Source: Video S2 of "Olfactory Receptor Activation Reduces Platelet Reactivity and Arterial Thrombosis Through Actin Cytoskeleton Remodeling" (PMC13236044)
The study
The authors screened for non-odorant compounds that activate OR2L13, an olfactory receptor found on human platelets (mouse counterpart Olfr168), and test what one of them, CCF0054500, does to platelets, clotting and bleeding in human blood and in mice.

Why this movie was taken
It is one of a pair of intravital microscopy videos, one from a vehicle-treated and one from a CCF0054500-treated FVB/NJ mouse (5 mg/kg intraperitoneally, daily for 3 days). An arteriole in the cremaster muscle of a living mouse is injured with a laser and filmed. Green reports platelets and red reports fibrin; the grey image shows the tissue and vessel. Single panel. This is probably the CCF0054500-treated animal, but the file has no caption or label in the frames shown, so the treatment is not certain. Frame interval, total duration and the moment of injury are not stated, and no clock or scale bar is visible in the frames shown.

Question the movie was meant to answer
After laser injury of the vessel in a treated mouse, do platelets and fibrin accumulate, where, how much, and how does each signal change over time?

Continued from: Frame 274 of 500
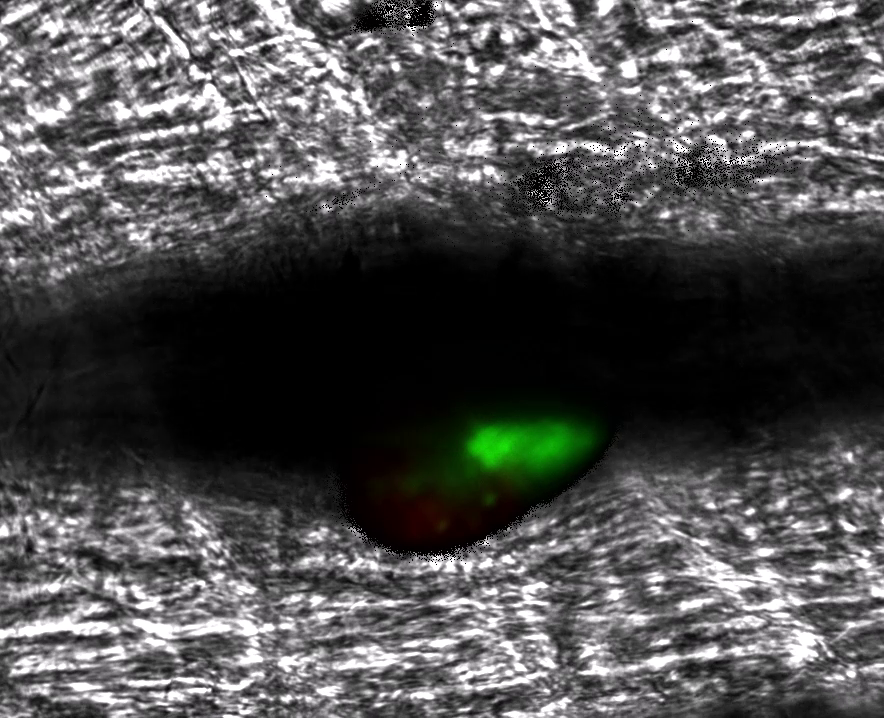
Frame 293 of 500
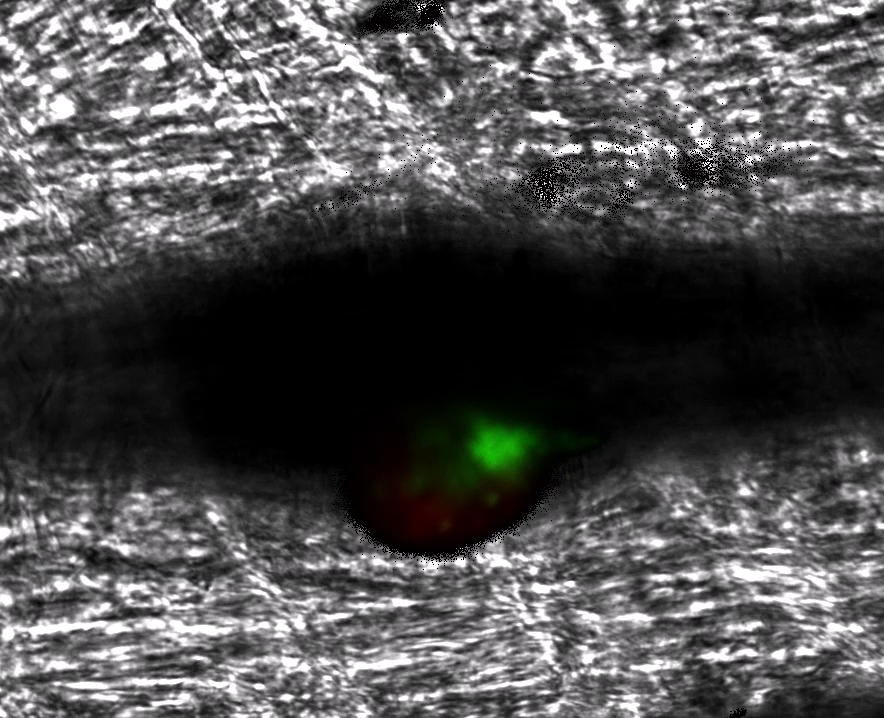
The platelet aggregate ends its fourth growth phase by losing most of its downstream lobe. The lobe keeps its full length to frame 277, is nearly pinched off from the core by frame 278, and is gone at frame 279 with about half of the platelet signal. The surrounding muscle barely moves or changes sharpness across that step, so this is a real loss, most likely embolisation under shear, although the freed lobe is not seen in the stream. The loss is too fast for gradual disaggregation, and compaction would not be expected to take away a whole lobe at once.

The bright upstream clump survives, supporting my idea of a stable core carrying a loosely joined downstream mass. A thin platelet strand trails from it, varying in length up to frame 293, as flow would draw out tethered platelets; this agrees with the flow direction shown by earlier drifting platelets. No clear regrowth has begun.

Fibrin persists in the wall pocket, slightly stronger, and the platelet spots there remain too. Fibrin may help anchor the base, but it evidently does not secure the outer platelets. Repeated shedding suggests weak outer cohesion, with or without the compound.

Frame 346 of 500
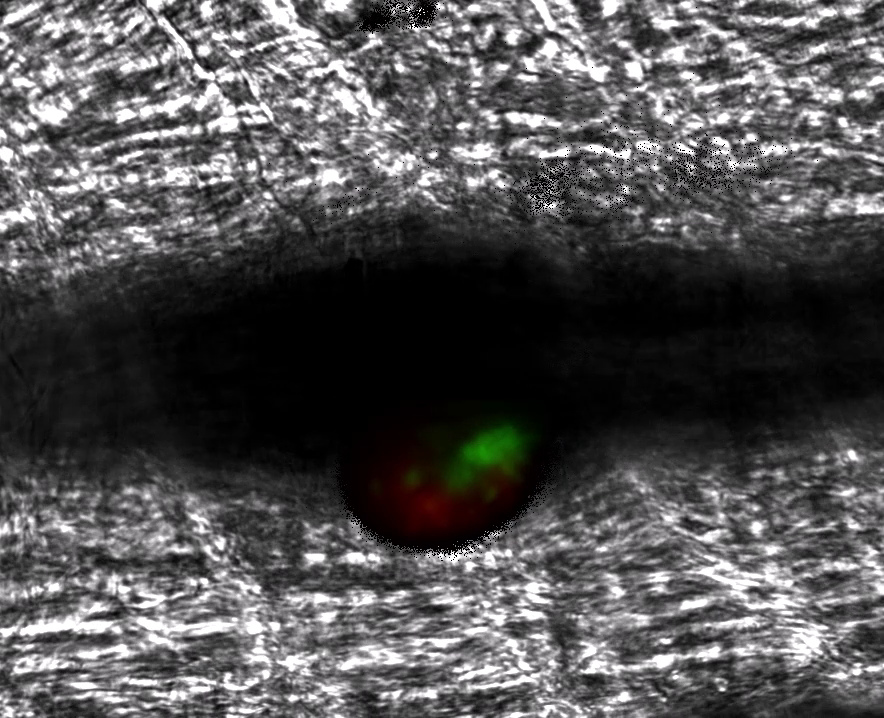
The platelet aggregate is now turning over quickly at its downstream edge: two short rounds of growth and loss leave its anchored core in place. After frame 293 the thin strand is replaced by a broader lobe, which by about frame 310 hangs from the core by a narrow neck, stretches downstream through frame 314 and is gone at frame 315. A second lobe builds to about frame 333, shrinks over the next few frames, and by frame 338 has been reduced to a small knob on a neck. At frame 339 a faint separate patch lies just beyond the core, and by frame 340 only a trace is seen farther downstream. This is probably a small embolus leaving, and with little change in the nearby muscle, refocusing is unlikely to explain the loss.

Recruitment and shedding thus nearly balance. New platelets are probably held by ADP- and thromboxane-dependent, reversible αIIbβ3 bonds, while the core has firmer contacts.

Fibrin becomes about a third stronger in the wall pocket and beneath the core but does not follow the lobes outward. Thrombin activity therefore still appears confined near the wall, perhaps strengthening the base without securing the outer platelets. The compound's contribution remains undetermined.

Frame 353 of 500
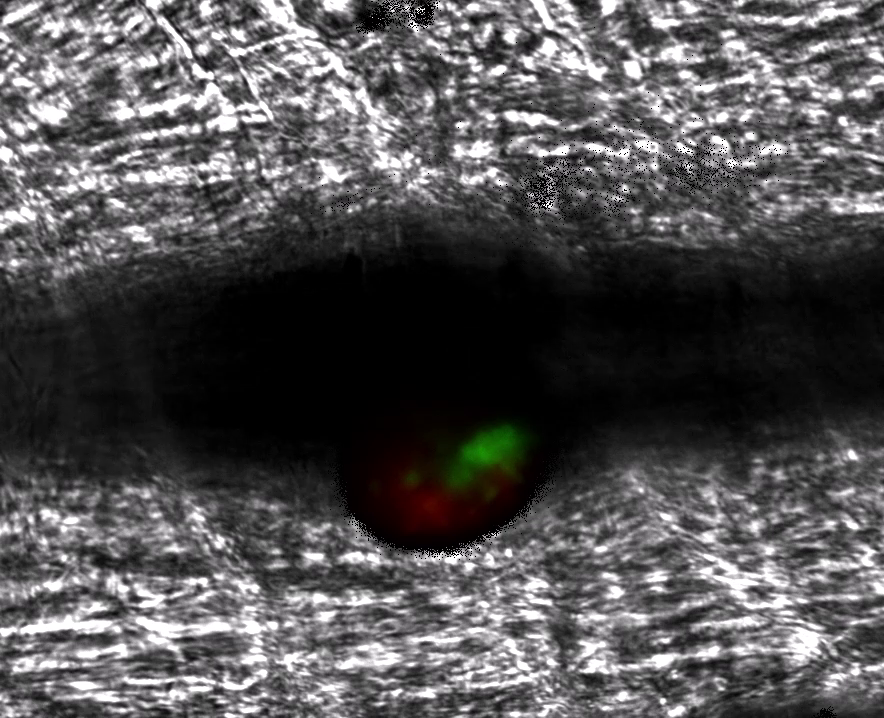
The platelet aggregate rests between growth and shedding. After losing its downstream lobe by frame 346, the anchored core keeps almost the same outline and brightness through frame 353, with only flicker-sized changes at its tip, and no new lobe has begun to form. Platelet arrival and loss are therefore either both low or closely matched, which these frames cannot separate. The core's persistence supports firmer platelet-platelet contacts there than in the lobes that were shed, probably through sustained αIIbβ3 binding.

Fibrin also holds steady in the wall pocket and beneath the core, and the small platelet spots within it stay put, so over this short interval thrombin's visible product neither spreads toward the lumen nor dissolves. The arteriole keeps its calibre, and most of the lumen is free of aggregate. So brief a pause does not show that the clot has stabilised for good, nor that the compound is acting.

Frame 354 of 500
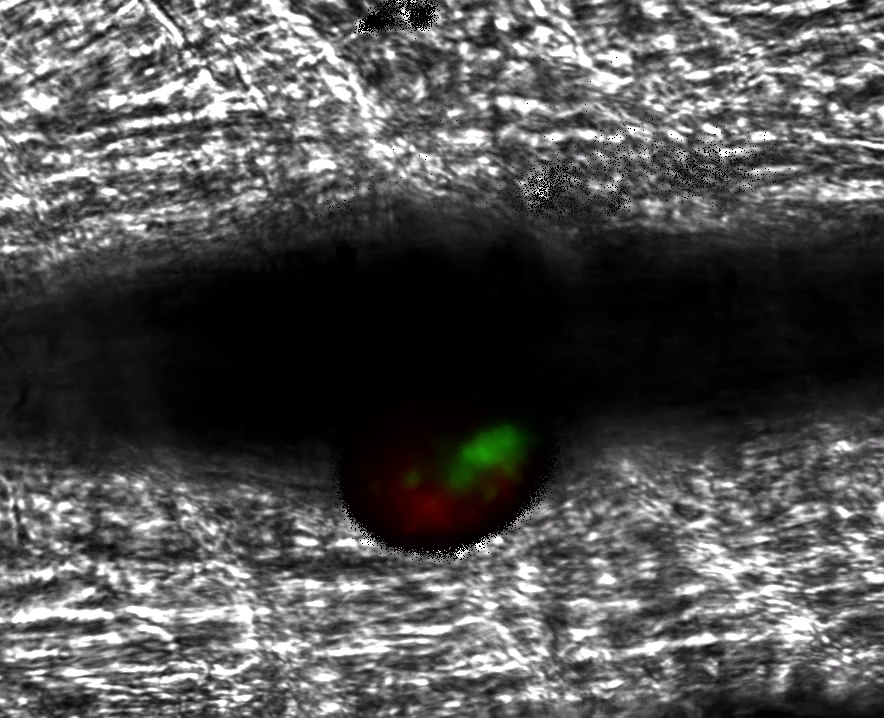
The platelet aggregate and fibrin deposit do not visibly change in this single step, so the pause between growth and shedding continues. The anchored core keeps its outline and brightness at the wall pocket, no new downstream lobe forms, and the small platelet spots within the fibrin stay put. Fibrin neither spreads into the platelet core nor fades.

The surrounding muscle does change: its fine texture is replaced, and muscle and both vessel walls shift together, by the same small amount, toward the uninjured side and slightly upstream. This is a small movement of the whole tissue, such as a breath or muscle twitch, perhaps with a change of depth, and not arteriolar constriction. The platelet and fibrin signals do not move with the tissue, perhaps because they were captured at a slightly different moment, so this step is not evidence that the clot withstood a mechanical pull.

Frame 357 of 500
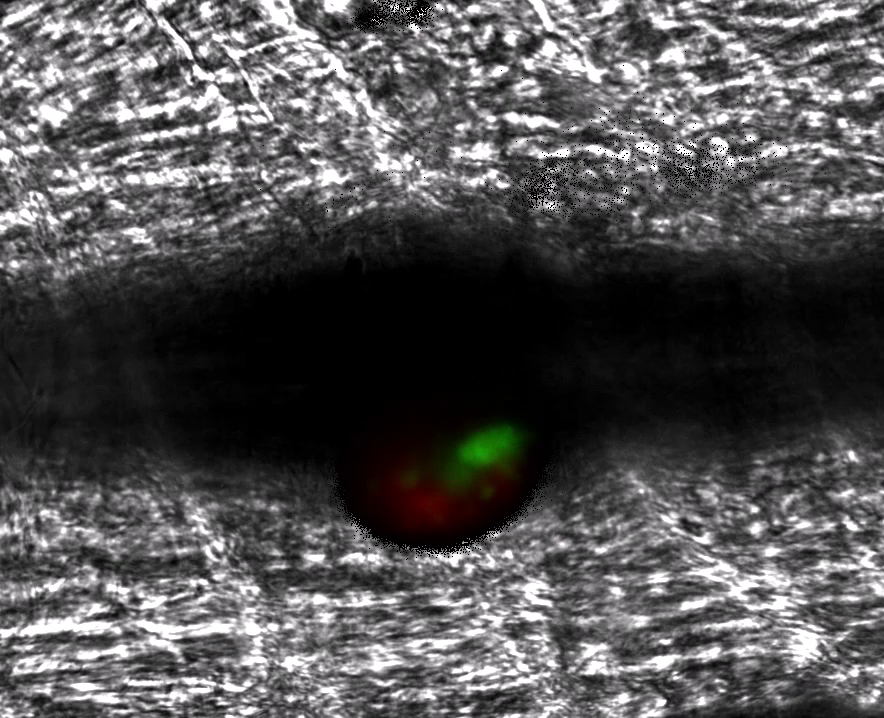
The platelet core stays anchored in its pause, with neither a new downstream lobe nor an abrupt loss. At frame 355 the core and its fibrin base are displaced with the wall, toward the uninjured side and slightly upstream, and by frame 357 tissue and clot are nearly back where they were. The clot thus rode through a small tissue movement without visible breakage. The platelet bridge toward the wall pocket dims at frame 355 and has only partly recovered at frame 357, as have small platelet spots within the fibrin. A few loosely held platelets may have left or compacted, but a shift in focal depth is likelier because the muscle texture changes at the same time. Fibrin stays confined to the pocket.

A faint platelet streak, drawn out along the vessel axis, appears mid-stream only in frame 356. This is probably one or a few platelets blurred by fast flow, so blood still passes the clot and can supply new platelets.

Both walls move the same way, leaving calibre almost unchanged, and the shift of frame 354 has reversed by frame 357. This supports tissue movement over constriction, and the fluorescence following about one frame later fits signals captured at different moments.

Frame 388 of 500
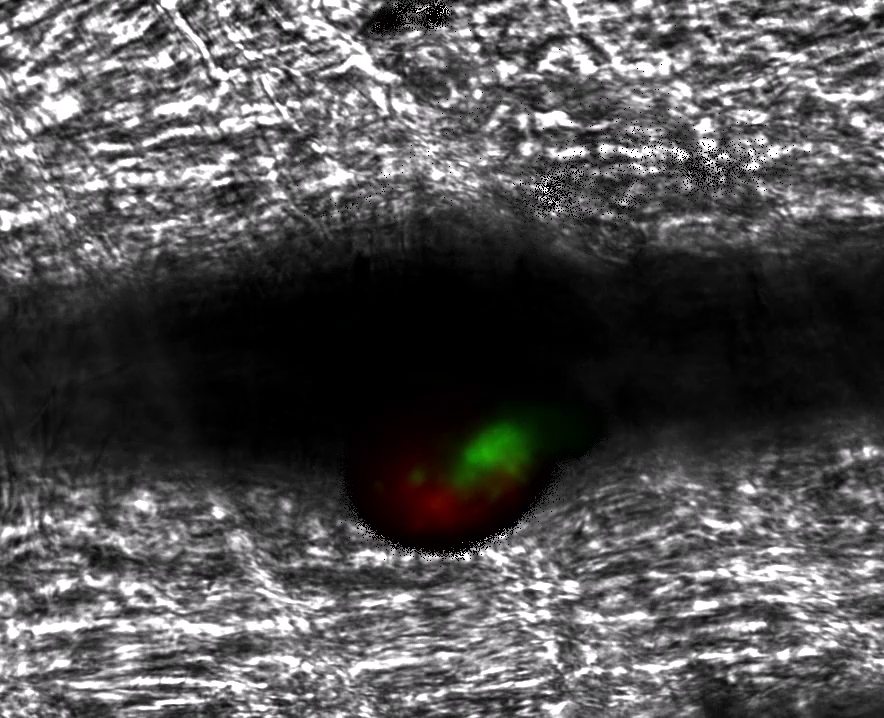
The platelet core stays anchored and slowly gains mass, its signal rising by roughly a quarter from about frame 366 to frame 388, so a modest new growth phase is under way. Platelets are probably packing onto the core and again collecting in its sheltered wake, held by loose, reversible αIIbβ3 bonds. A faint extension on the downstream side shows first at frame 385, weakens for two frames and is plain again at frame 388. It is dim and diffuse and the muscle texture changes over the same steps, so it may be a tethered or passing aggregate or platelets brought into focus. The core's own gain began before that change, so focus alone does not explain it.

The platelet bridge to the wall pocket, dimmed at frame 357, is filled in again within a few frames, by 362 at the latest. This favours the focus explanation over platelet loss, though some new recruitment is possible.

Fibrin becomes moderately stronger, by about a sixth, but remains in the pocket and beneath the core, without following the extension. Thrombin's visible product thus still marks the injured wall, and most of the lumen remains free of aggregate.

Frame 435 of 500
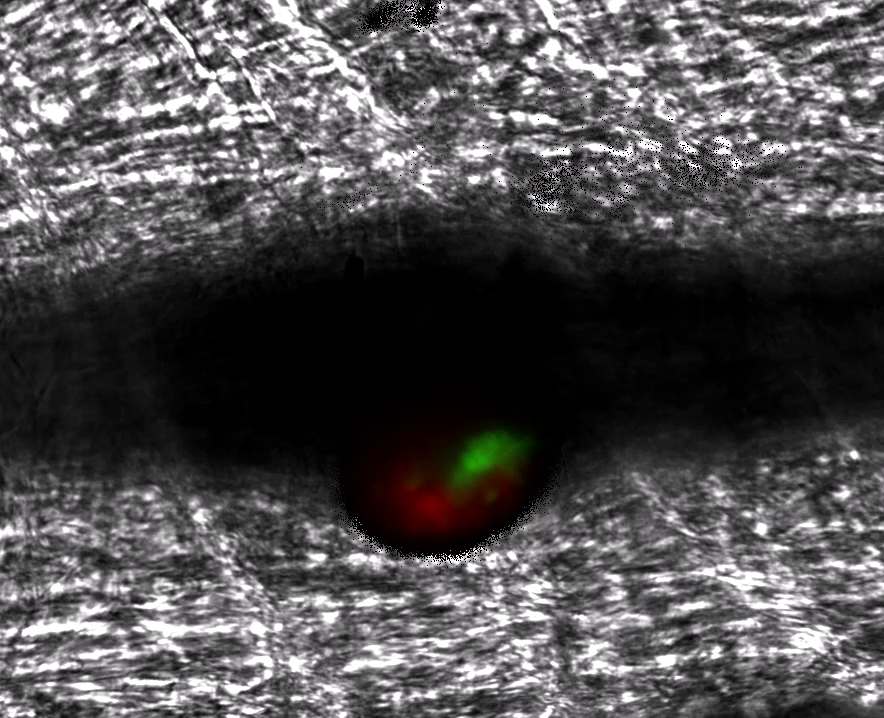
The platelet aggregate gives up its modest recent gain and then settles. The faint downstream extension of frame 388 is gone by about frame 394, so it did not become a lasting lobe. The core stays full on its downstream side until frame 400, then loses about a quarter of its signal by frame 403 and does not regain it. Some change in muscle texture accompanies this step, but the lasting loss fits a small shedding event better than refocusing alone. From frame 404 to 435 the core is nearly constant, with only a short tip at its downstream end. Platelet arrival and loss are now low or closely matched, unlike the earlier large cycles. Falling agonist supply at the surface, or tighter packing of the core, could explain this calm.

Fibrin in the wall pocket and beneath the core keeps increasing, by nearly a fifth over the interval, so thrombin is probably still producing it there while platelet turnover falls. The small platelet spots in the pocket look fainter by frame 435, perhaps through focus, bleaching or loss. Most of the lumen remains free of aggregate, and this quieting cannot be assigned to the compound.

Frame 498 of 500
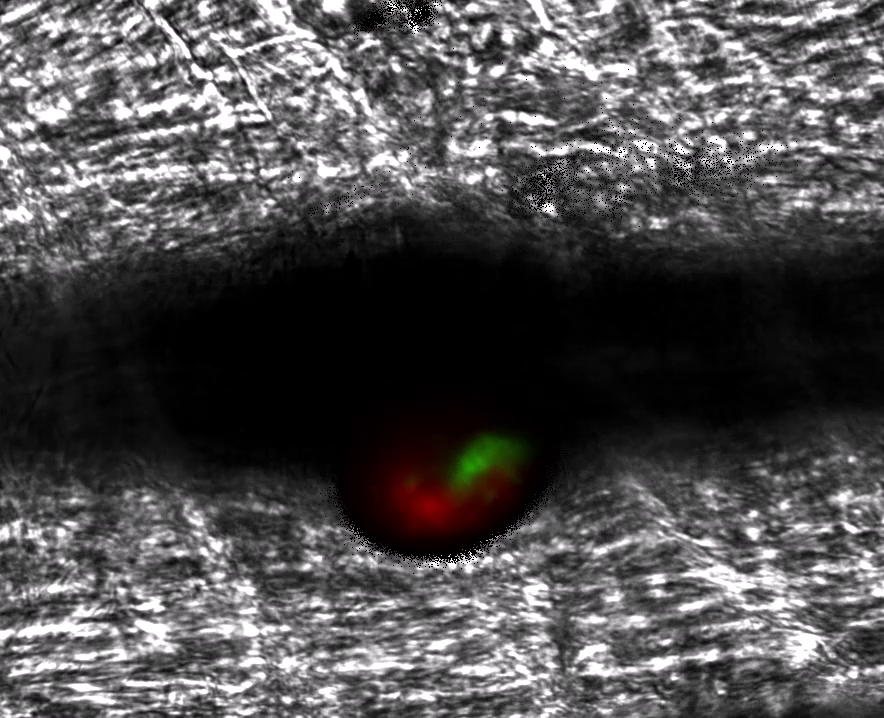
The haemostatic response ends in a quiet state: the platelet core stays anchored from frame 435 to 498 with almost the same outline, building no downstream lobe and shedding none abruptly. Its signal and area decline gradually, by roughly 15%, which slow platelet loss, tighter packing, bleaching or focus could each explain. This is the longest calm since the aggregate formed, which supports low or closely matched platelet arrival and loss. Fading local ADP, thromboxane and thrombin at the lumen-facing surface would explain it, with sustained αIIbβ3 bonds holding the core.

Fibrin in the wall pocket and at the core's base continues its steady rise, gaining nearly a further fifth. Thrombin may still be active there, sheltered from flow. The small platelet spots persist in place within the fibrin at their dimmer level, so whether focus, bleaching or loss dimmed them stays open.

Overall, platelets came first and repeatedly grew and shed, whereas fibrin came later, accumulated without setback and stayed near the wall. The arteriole never occluded, but only the paired vehicle movie and replicates could link this to the compound.

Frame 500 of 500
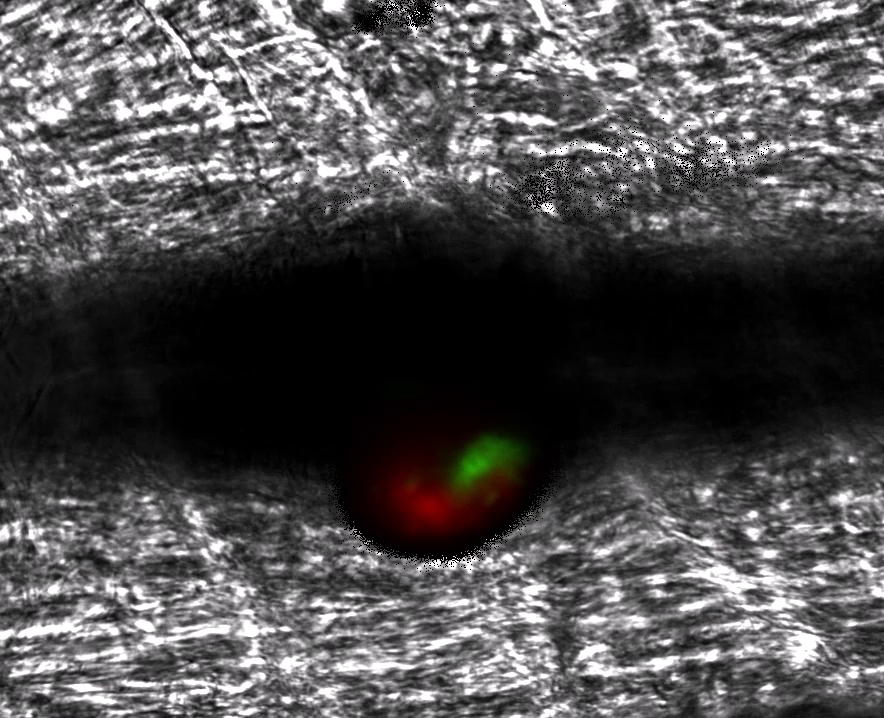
The haemostatic response does not visibly change over these last two steps, so the recording closes within the calm that began by frame 404. The platelet core keeps its outline and its anchorage at the edge of the wall pocket, with only flicker-sized differences in brightness, and no downstream lobe forms or detaches. Fibrin stays in the pocket and beneath the core, and the small platelet spots within it remain. Two steps are too few to tell whether thrombin is still adding fibrin there.

The muscle beside the vessel holds its position, with only slight changes in its fine texture, and the arteriole keeps its calibre.

The movie therefore ends with a small, wall-anchored platelet core over a fibrin-rich base in a lumen that is still largely open. It does not show whether this calm would have lasted, or whether the compound contributed to it.

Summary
After vessel injury, platelets adhere, recruit more platelets through ADP, thromboxane and thrombin, and bind one another through αIIbβ3, while thrombin also makes fibrin. That scheme comes from other work; this movie shows only its outcome. Times are frame numbers.

The arteriole had no detectable deposit at first and widened by frame 12; the apparent doubling at frame 17 was probably largely optical. Platelet signal appeared faintly from about frame 19 and formed a clear plume at one wall by frame 39, implying injury there. The aggregate then repeatedly grew a downstream lobe and lost it, usually in a single step: at 48, 91, 168, 264 (partly), 279 and 315, over a few frames by 340, and slightly at 400–403. At 44–47 the detached arm is seen drifting downstream, and before several later losses the lobe stretches on a thinning neck, so embolisation under shear is well supported. A small anchored core survived and was almost steady from frame 404.

Fibrin emerged at about frame 140–155, was definite by 211, and then rose steadily to frame 500 without setback. It stayed near the injured wall, and the lumen never occluded.

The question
The movie answers partly. Both signals accumulate at one injured-wall site. Platelets come first, project into the lumen, peak repeatedly (about frames 90, 164 and 263, the last being the largest), and end as a small core with about a fifth of the peak signal. Fibrin follows, keeps increasing to the end, and stays in the wall pocket and beneath the core. These amounts are relative, because display scaling is unknown and low signal may be hidden by thresholding.

The paper's other movie, presumably the vehicle animal, looks different. A tiny platelet spot is present early, fibrin becomes visible at about frame 100, and the main platelet mass grows smoothly from about frame 135, covers roughly five times the displayed area reached here, and then shrinks gradually. It has no abrupt lobe loss. Its final fibrin signal is of similar displayed amount. This contrast fits a compound that weakens platelet accumulation and cohesion more than fibrin formation, but it is one vessel against one vessel, with unmatched injury, flow and display settings. Treatment of the present mouse is probable but unlabelled, and injury time and frame interval are unknown, so the movies alone cannot establish a drug effect.

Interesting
1. Platelet loss repeatedly removes the downstream lobe and spares the core. This could reflect a strongly activated core carrying reversibly bound platelets, as the core-and-shell view of these thrombi proposes (PMC13004377). Low thrombin is a rival explanation: in this injury model, thrombin inhibition increases embolisation, and some shedding is normal in untreated mice (PMC6899896). I am confident of the pattern, less so of the cause. P-selectin labelling, faster imaging, and P2Y12 or αIIbβ3 blockade in both treatment groups would test it.

2. Fibrin rises steadily from about frame 200 to the end, regardless of whether the platelet mass is growing, shedding or calm, and its strongest signal lies in the wall pocket beside the core. Thrombin may persist on injured endothelium or matrix, sheltered from flow and largely independent of the outer platelets. Confidence is moderate, since slow antibody penetration could contribute. A thrombin sensor, late thrombin inhibition and confocal stacks would help.

3. Small platelet spots persist at fixed places within the fibrin while outer platelets turn over. They might be procoagulant platelets supporting thrombin generation, or simply trapped platelets. Their persistence is clear; their role is a guess. Annexin V or lactadherin labelling and single-platelet tracking would distinguish these.

